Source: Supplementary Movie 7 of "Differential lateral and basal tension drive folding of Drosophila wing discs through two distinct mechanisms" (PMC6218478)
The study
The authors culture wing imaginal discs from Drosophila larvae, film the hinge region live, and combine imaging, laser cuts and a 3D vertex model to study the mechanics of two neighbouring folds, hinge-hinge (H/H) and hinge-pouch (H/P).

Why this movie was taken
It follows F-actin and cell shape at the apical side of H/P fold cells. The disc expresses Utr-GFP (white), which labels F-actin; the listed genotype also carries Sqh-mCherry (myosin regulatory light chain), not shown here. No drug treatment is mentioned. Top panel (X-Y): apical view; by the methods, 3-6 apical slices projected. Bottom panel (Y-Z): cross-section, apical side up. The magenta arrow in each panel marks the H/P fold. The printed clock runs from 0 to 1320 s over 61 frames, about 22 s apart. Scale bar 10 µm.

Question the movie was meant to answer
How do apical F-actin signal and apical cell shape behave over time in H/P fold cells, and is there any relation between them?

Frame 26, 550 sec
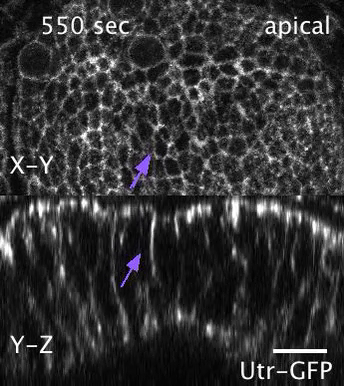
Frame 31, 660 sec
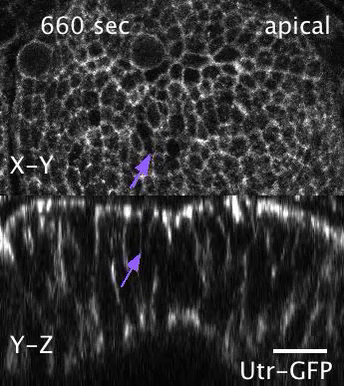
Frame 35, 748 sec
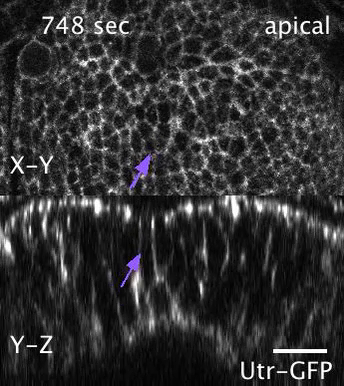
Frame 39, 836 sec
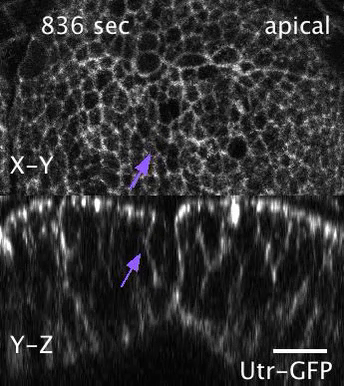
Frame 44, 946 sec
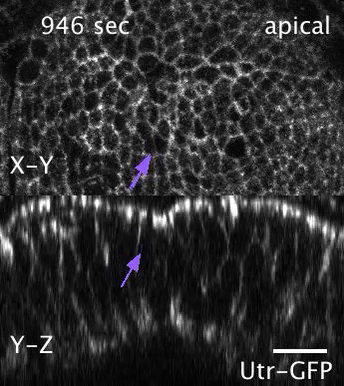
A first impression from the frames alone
Strong lateral F-actin builds beside an open, actin-poor apex. Seen: at about 462-506, 814-836 and 1078-1122 s an open dark apex face-on lies over a gap in the apical band, next to an F-actin-rich lateral membrane. The notes report opposite apical and lateral signals at the dip, weak elsewhere. Inference: cells may move contractility from apex to sides, with apical relaxation letting volume redistribute while the cell shortens. A wide cell filling the section could also expose its side membranes and hide apical spots, imitating the exchange.

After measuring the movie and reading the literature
Apical actin often dips as cell sides brighten
In films of one fold of the fly wing disc, actin at the tops of a small group of cells tends to fade over the same one to three minutes in which actin along their sides rises, though whether single cells shift actin from top to side is untested.

What cannot be decided comes first. Whether single cells shift actin or contractility from apex to sides needs every face of one cell, a fast passive marker, and myosin or a perturbation. None is available here.

The first reader saw open, actin-poor apices beside a strong lateral membrane. Two of three named episodes hold, frames 22-24 and 37-40; in frames 50-52 the apical band is not depleted.

Behind them is a looser relation. In a window of several cells at the hinge-pouch dip, apical and lateral Utr-GFP are opposed through the film (r=-0.63), also outside those episodes (-0.55). A sinking apex could leave one window for the other, so I widened and separated the windows (-0.55) and removed apex depth (-0.54) or cell height (-0.50). The face-on panel agrees near the section (rows 105-115, -0.53), weakly in neighbouring rows, though other patches of the field reach similar values by chance.

Four of four hinge-pouch sections are negative. Two of the three tested survive depth correction: this movie and Movie 6b (-0.52, partial -0.47). Movie 6c does not (-0.50, partial -0.18), and Movie 6a is one pulse. The one hinge-hinge section shows nothing (+0.06). Off the fold it is not wholly absent: one of two windows in Movie 6b gives -0.23, and windows near x=66-102 here give -0.3 to -0.4. A membrane marker shows none, but at 3-minute intervals. The method recovers the paper's known lead of lateral actin over shortening.

Apical spot brightness, not spot number, follows the lateral signal, which argues against section geometry. My direct test of geometry in Movie 6b failed because the section could not be located. Frame-to-frame changes are weakly opposed, order is unresolved, and some frames in Movie 6c and Fig. 6b show apex and sides bright together. The authors' apical area versus height plot gives no support to volume moving into a relaxed apex.

The paper plots lateral pulses and apical pulses separately, so an open, actin-poor apex is already explained; I found no comparison of the two. Ciona siphon cells shift actomyosin between these domains over hours. What remains is a minute-scale correlation at one fold, a lead for whole-cell measurement.

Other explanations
1. Section geometry (a wide cell or straightened membrane in the fixed plane), about 25%. For: the wide gap near x=90 at frames 11-14, away from the dip, gives r=-0.54 at 21 px. Against: spot brightness matters, spot number does not. The Movie 6b mid-layer test did not settle it: the section could not be located, and at the best guess the mid-layer did not follow Y-Z lateral (-0.07 to +0.16); a patch elsewhere, near (90,135), is weakly positive with lateral and negative with apical. Indy-GFP gives mean r=-0.03 over 60 windows, range -0.35 to 0.23 (2.5-97.5%), but at 3-min sampling.
2. Passive dilution as cells shorten and apices widen, about 15%. For: apical signal and height vary together (r about 0.47). Against: partial on height -0.50.
3. Apex sinking between windows, about 8% in Movie 7, likely the main cause in 6c (depth versus lateral +0.61; -0.50 falls to -0.18).
4. Bleaching, focus or saturation, under 5%.

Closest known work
Nearest opened: PMC6218478 (source), same cells, with lateral and apical pulses each reported and plotted; what is left is only their phase relative to each other.
PMC13630385 (opened, passages): Ciona siphon, actomyosin moves from lateral to apical, then back to lateral, to drive invagination. Same domains and idea; differs in being stage-by-stage over hours, in fixed embryos, with active myosin and optogenetic tests. It cites ascidian endoderm (Sherrard 2010), which I did not open.
Not opened (search openings only): PMC6276876, basal myosin loss in the ventral furrow; PMC4759631 and PMC5865161, basal oscillations in follicle cells.
Left as new: a minute-scale apical-lateral opposition in Utr-GFP at one wing-disc fold, correlation only.

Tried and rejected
Third episode (frames 50-52): rejected. Narrow apical window in Movie 6c (-0.68): rejected as motion-inflated. Basal signal as partner: -0.19, p=0.055. Locating the 6b section: failed. Movie 6a, one lateral pulse over 28 frames: raw r=-0.75, but the apical band changes only about 10-15%, so not counted as support alone. An earlier wording that lateral leads apical: dropped, order unresolved. The paper was opened at a check, alongside the first measurements, earlier than the brief asked.

